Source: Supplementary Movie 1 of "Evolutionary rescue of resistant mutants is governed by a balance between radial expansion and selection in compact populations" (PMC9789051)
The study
The authors grow colonies of budding yeast (Saccharomyces cerevisiae, non-motile, W303 background) in which slower-growing drug-resistant cells compete with wild-type cells, and use an engineered, fluorescence-coupled "synthetic mutation" to follow the fate of resistant lineages.

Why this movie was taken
It illustrates the synthetic mutation system in single cells. The strain is yJK26, resistant to hygromycin B. Its cassette carries a red fluorescent protein (ymCherry) between loxP sites, followed by a cyan one (ymCerulean) linked to a cycloheximide-resistance gene. Red reports the original, uncompensated state; cyan reports the state after Cre-loxP recombination. The Cre is inducible by β-estradiol and recombination is stochastic. It is a single-cell-resolution time lapse in one panel; the colours appear to be overlaid on a transmitted-light image, with a greenish background. The β-estradiol and cycloheximide concentrations, frame interval and scale are not given for this movie.

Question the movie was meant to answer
Which colour does each cell show over time as the group grows, and how do the colours of mother and daughter cells compare?

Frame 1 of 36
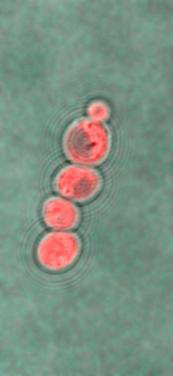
These budding yeast all still report the original, uncompensated state: four cell bodies in a short chain, and the small bud on the end cell, carry ymCherry with no evident ymCerulean. The chain is probably one small family whose walls have stayed in contact after division, since yeast cannot swim apart. The end cell is committed to a division cycle, and its bud already contains ymCherry because mother and bud share cytoplasm through the neck. In that cell and its neighbour, a large vacuole probably accounts for the weakly labelled area, as cytosolic protein is excluded from it.

Each cell carries the cassette in its genome. β-estradiol activates Cre, which can cut out the loxP-flanked ymCherry gene and so allow expression of ymCerulean and the linked cycloheximide-resistance gene. Excision is stochastic per cell but permanent, so descendants of a switched cell should inherit it. Colour should lag behind genotype: ymCerulean must be made and mature, while existing ymCherry, if stable, fades mainly by dilution into growth and buds. A cell here could therefore already have recombined without showing it. The movie will test which cells switch, and whether daughters match their mothers.

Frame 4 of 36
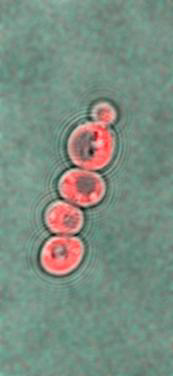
All four cells and the bud still report the original cassette state: ymCherry fills their cytoplasm and no ymCerulean is evident, so none has visibly switched. Growth is going into the bud: its diameter rises by about an eighth, roughly 40% in volume, while the cell bodies change too little to separate from focus, and no other cell has started a bud. Secretion and protein synthesis are therefore running. With the frame interval unknown, this gives no absolute rate.

The clearest change is inside the cells. The two cells at the far end from the bud, almost evenly labelled before, now each show a compact area that excludes ymCherry, probably a vacuole, and the budding cell's neighbour has a more sharply bounded one. Vacuoles fuse, enlarge and move within minutes in yeast, and nutrient or drug stress can promote this, but focus sharpens in this frame, so enlargement is uncertain. These dark areas mark where ymCherry is excluded, and do not indicate recombination.

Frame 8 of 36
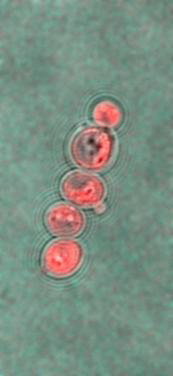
The second cell in the chain has now entered its own division cycle. A tiny bud breaks out beside its contact with the third cell, first visible at frame 6 and distinct by this frame, which means the cell has passed Start and polarised secretion and actin toward that site. The older bud has gained nearly half its volume again and is well filled with ymCherry, while its mother shows no comparable growth, as expected when growth is directed into the bud. Whether their neck has closed cannot be seen. These cells are still synthesising material, which argues against a complete block of translation.

No ymCerulean is evident, so no cell has visibly switched. The new bud looks pale probably because it is so small and thin, not because it has lost ymCherry.

The dark granules at the large cell's vacuole shift between frames, probably moving inside it or along its edge. In the third cell, the area excluding ymCherry stays distinct and drifts toward the far end cell, while in the far end cell it fades from view by this frame. That looks like vacuole movement or a change of focal plane, not a lasting change in size.

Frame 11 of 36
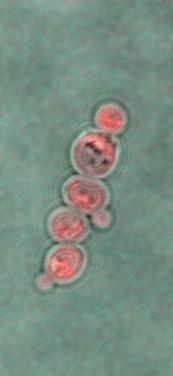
The far end cell has now also committed to division: a bud emerges at its outer pole, clear from frame 9, and keeps enlarging, while the second cell's slightly older bud roughly quadruples in volume. Two neighbours budding within a few frames of each other, with the third cell still unbudded, suggests that each cell passes Start on its own schedule. Continued bud growth shows that wall building and protein synthesis are active. The first bud also keeps growing, by about half in volume, though its separation from its mother remains unresolved. The end cell's bud lies opposite its contact with the third cell. W303 strains commonly carry a bud4 mutation that disrupts axial budding, which may explain this site, although the cell's birth scar is not visible.

Both young buds contain ymCherry, as expected from cytoplasm shared with their mothers, and no ymCerulean is evident. ymCherry weakens by roughly a fifth to a third across the cells together, the far end cell included. A shared decline fits softer focus or bleaching better than stochastic, cell-by-cell recombination.

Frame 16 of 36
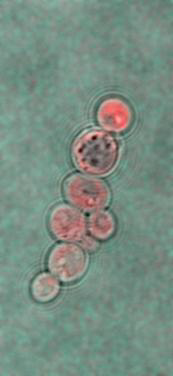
The far end cell and its bud are the first to show the switch. Both have turned pale and almost neutral because ymCerulean is probably already building up on top of remaining ymCherry: from about frame 13 their ymCerulean signal climbs above that of unswitched neighbours, and the bud now far exceeds the second cell's bud of equal size. Their ymCherry is still close to the third cell's, so at this stage the pallor marks a gain of the new reporter more than loss of the old one. Focus or bleaching alone should not raise ymCerulean in one pair only. In other work on yeast, Cerulean matured with a half-time near 10 minutes and mCherry near 50 (PMC8938947), so the new reporter can appear before the old one is gone. The bud's matching colour reflects shared cytoplasm and perhaps an inherited switched cassette.

Growth is quick: the two younger buds enlarge about three- to fivefold in volume, and a further small bud appears from frame 13 at the edge of the third cell, probably its own. The large mother of the first daughter does not visibly rebud. Its vacuole fills most of the cell, confining ymCherry to a thin cytoplasmic rim with dark granules, perhaps lipid droplets. Age or stress could produce this, but neither is reported here. The absence of ymCerulean gives no sign of recombination in that cell.

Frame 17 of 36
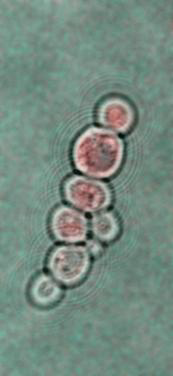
The family has probably changed little over this one interval. A focal shift explains most of the difference, since thick bright rims and dark outlines appear around every cell at once and ymCherry drops in nearly all of them. The useful evidence is what differs between cells under the same shift: the far end cell falls further below the third cell in ymCherry and keeps more ymCerulean, so its switch still stands out. Its bud looks almost neutral, but it holds about as much ymCherry as the second cell's equal-sized bud and carries more ymCerulean on top. The neutral look again means two reporters mixed, and does not show that ymCherry is gone.

The second cell's bud also looks pale while its mother keeps ymCherry, but it was well labelled one frame earlier. Dilution is unlikely to act that fast, so I would not call it switched. The first daughter's weaker signal needs the same caution.

The large mother now shows ymCherry across more of its interior, with a smaller excluded area. In a spherical cell, a shifted focal plane brings cytoplasm above or below the vacuole into view, so this single frame is no evidence that the vacuole shrank.

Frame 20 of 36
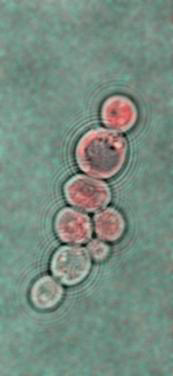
The family is now clearly split into two reporter states. As focus returns, all the other cells regain a clear ymCherry signal, while the far end cell and its bud stay pale. Focus and bleaching therefore cannot explain this pair, which strengthens the case that its cassette was excised. The switch is still in transit: both cells keep some ymCherry, in the mother about half the third cell's level, and their ymCerulean has risen well above that of every unswitched cell of similar size. Together the two look neutral, which hides how far the new reporter has already accumulated. With no ymCherry gene left, the old protein should now be lost without replacement.

The second cell's bud recovers ymCherry step by step as its outline sharpens, confirming that its earlier pallor was optical and that it is still unswitched, like its mother. The tiny bud now shows some ymCherry too, which favours the third cell as its mother over the pale end cell.

The large mother again shows a vacuole filling most of its interior, with granules gathered toward its daughter and ymCherry confined to the rim. Stress or age remains a guess.

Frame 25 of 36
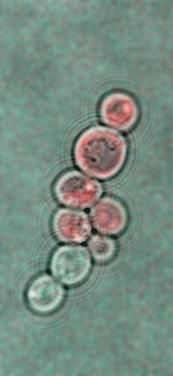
The switched pair is now making ymCerulean faster than it keeps ymCherry, so the balance between the two reporters has tipped. ymCerulean climbs steadily through the interval in both cells while ymCherry drains to near background in the mother, with a little probably left in the daughter. Their interiors therefore pass from neutral to distinctly cool; the greenish background cannot explain this, because unswitched cells stay darker than the background in that signal. Mother and bud change together, as expected if excision came before their nuclei separated, or if the bud's protein came from a shared cytoplasm. Colour alone cannot show which.

All three younger buds are still growing. The third cell's bud about doubles in volume, the largest proportional gain, and carries ymCherry through most of the interval, supporting that parentage; its paler look now is a single-frame change with focus. The second cell's daughter has reached roughly two-thirds of its mother's volume, and both stay visibly unswitched.

In the second cell, a vacuole becomes clear and persists, crowding ymCherry toward the daughter's side. The large mother's granules keep shifting around its vacuole, and it still has no new bud.

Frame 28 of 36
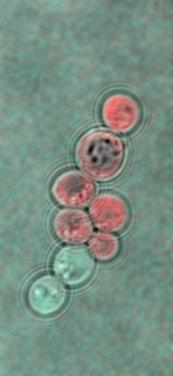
The switched pair now expresses ymCerulean strongly: over three frames the signal roughly doubles in the far end cell and its daughter until both stand out plainly from the background. With little ymCherry left, this is the expected outcome of Cre excising the cassette, and the linked cycloheximide-resistance gene is probably expressed too, though no growth advantage is visible. Mother and daughter share the same state, with the daughter somewhat brighter, and neither has begun a new bud. The switched daughter's ymCerulean rises while the cell itself enlarges, so synthesis is outpacing dilution; this favours the daughter making its own from an inherited switched cassette, if its neck has closed.

ymCherry also looks stronger in several unswitched cells as focus changes, so part of the brightening may be optical, but the divergence in reporter is not. The third cell's bud keeps enlarging and again shows clear ymCherry, like its mother, despite touching the switched cell. Reporter state therefore follows lineage, not contact.

The large mother still has not rebudded. The granules around its vacuole look darker and more numerous, which may partly reflect focus; their identity, and whether the cell is arrested, remain uncertain.

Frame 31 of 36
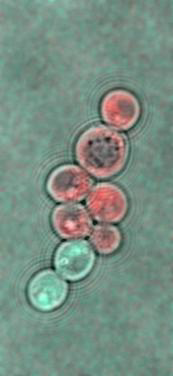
The switched daughter is accumulating more ymCerulean, and its signal rises clearly while its mother's holds nearly level, so the daughter now leads. Both remain well above the background. With the cassette excised, each new round of synthesis and maturation adds ymCerulean. The daughter is still enlarging, by roughly 15% in volume, so its production outruns dilution; a smaller vacuole in the daughter could also raise its average. The compact bright patches inside both cells shift with focus, so I would not read them as protein localisation.

The other six cells keep ymCherry and show no ymCerulean, so no second switch is visible. The second cell's daughter gains a similar amount of volume and the third cell's bud rather less, and no cell starts a new bud. Growth therefore continues in cells that have already formed, while entry into new cycles does not; the cause is not reported.

The large mother's granules now form a ring around its vacuole and look smaller. They probably lie at the vacuole's surface, where lipid droplets could sit, and their earlier darkening was mostly focus. The second cell also shows one briefly, beside its own vacuole.

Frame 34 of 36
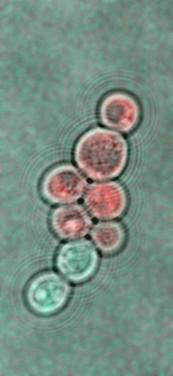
The family holds its two reporter states, with no visible new switch and no persistent new bud. The switched mother and daughter stay free of evident ymCherry, as permanent excision predicts, and the other six cells show ymCherry without evident ymCerulean. The pair's ymCerulean looks slightly paler by the end, but thick bright walls appear around all the cells at the same time and ymCherry in the first daughter drops too, so this is focus rather than lost protein; whether ymCerulean is still accumulating cannot be judged. The third cell's bud gains a little size, but across this focal change the other daughters cannot be measured well enough to say whether growth has slowed.

Inside the large mother, the dark granules spread across the face of the vacuole before blurring with focus. Together with their ring-like arrangement a few frames before, this fits bodies scattered over the surface of a roughly spherical vacuole and seen at different depths, although some could be moving inside it. The second cell again shows granules at its vacuole, so they are not unique to the large mother, weakening them as a sign of age. Neither cell shows ymCerulean, so nothing ties the granules to recombination.

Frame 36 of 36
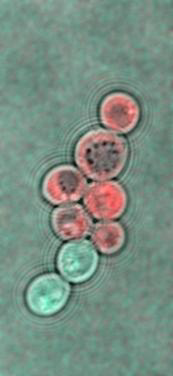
The family ends in two reporter states that follow descent: the switched far end cell and its daughter carry ymCerulean without evident ymCherry, while the other six cells keep ymCherry. The pair's fuller ymCerulean signal returns as focus recovers, confirming that its recent paleness was optical. All four mother-daughter pairs match in which reporter they show, three unswitched and one switched, as expected for a heritable cassette. They differ in strength: the switched daughter carries more ymCerulean than its mother, as the first and second cells' daughters carry more ymCherry than theirs. This one visible switch cannot give a rate, show whether excision preceded nuclear division, or rule out recent recombination still hidden by ymCherry. The second cell's daughter and the switched daughter are now each about as large as their mothers, yet no new bud appears, so any growth benefit from cycloheximide resistance remains untested here.

The large mother's granules again form a ring around its vacuole, and the second cell's line its vacuole's edge, as bodies on the vacuole's surface would look in mid-section. They may be lipid droplets docked there, but no marker identifies them. The first daughter and the third cell also show vacuole-like areas excluding ymCherry, so such compartments are common among these unswitched cells.

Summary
Each yeast cell carries a cassette that expresses ymCherry until Cre excises that gene, permanently allowing expression of ymCerulean and the linked cycloheximide-resistance gene. The frame interval is unknown, so times are frame numbers. At frame 1, four cells and one bud all show ymCherry. The second cell's bud appears at frame 6, the far end cell's at frame 9 and probably the third cell's at frame 13, so cells enter division on separate schedules. ymCherry weakens in all the original cell bodies over the first dozen frames. Then one pair diverges: in the far end cell and its bud, ymCerulean rises from about frames 13 to 16 while ymCherry is still present, so they look neutral near frames 16 to 20. ymCherry is nearly gone by about frame 25, and ymCerulean is plain by frame 28. Excision itself is invisible and must precede frame 13. The other six cells keep ymCherry to frame 36. No persistent new bud appears after frame 13, but existing daughters keep growing. The cells stay in contact, so the chain folds into a compact family.

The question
The movie answers this partly. It clearly shows final states: two cells with ymCerulean (frames 28 to 36) and six with ymCherry. All four mother-daughter pairs match in reporter, though the third cell's parentage of its bud is inferred from position and colour. An unswitched bud touching the switched cell keeps ymCherry, so reporter state follows descent rather than contact. The switched pair changes together, and ymCerulean was rising in both while the bud was still small. Later the daughter became brighter than its mother while growing, so it probably makes its own from an inherited cassette. This fits excision before nuclear division, but an open neck or two separate excisions could also produce it. Neither switched cell rebuds, so inheritance by later generations goes untested, and one visible event gives no switching rate.

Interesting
First, ymCherry vanishes faster than growth explains. Between frames 11 and 20 the pair's combined volume rises only about 1.2-fold, yet ymCherry falls by more than half. The unswitched third cell also lost about half of its ymCherry before it budded, so bleaching or turnover, unreplaced after excision, probably does most of the work. Fading alone does not identify a switch: the large mother also becomes very weak in ymCherry but never gains ymCerulean. Moderately sure; test by varying exposure and by blocking synthesis in unswitched cells.

Second, growth and budding come apart. The second cell's daughter and the switched daughter each reach about their mother's size by frame 36, yet no cell rebuds after frame 13. The large mother never visibly rebuds, and granules persist at its vacuole. Drug, light or medium effects could delay new cycles in all the cells. Low confidence; test with a bud-neck marker, bud-scar, lipid and vacuole dyes, and drug-free or less-illuminated controls.

Third, older daughters carry more of the current reporter than their mothers: nearly twice the ymCherry in the first and second cells' daughters at frame 36, and more ymCerulean in the switched daughter. Large maternal vacuoles probably displace cytoplasm, and newly grown cells also hold newer, less bleached protein, so whole-cell colour may misstate expression. Moderately sure; test with z-stacks, a vacuole marker and a constitutive cytosolic reference.

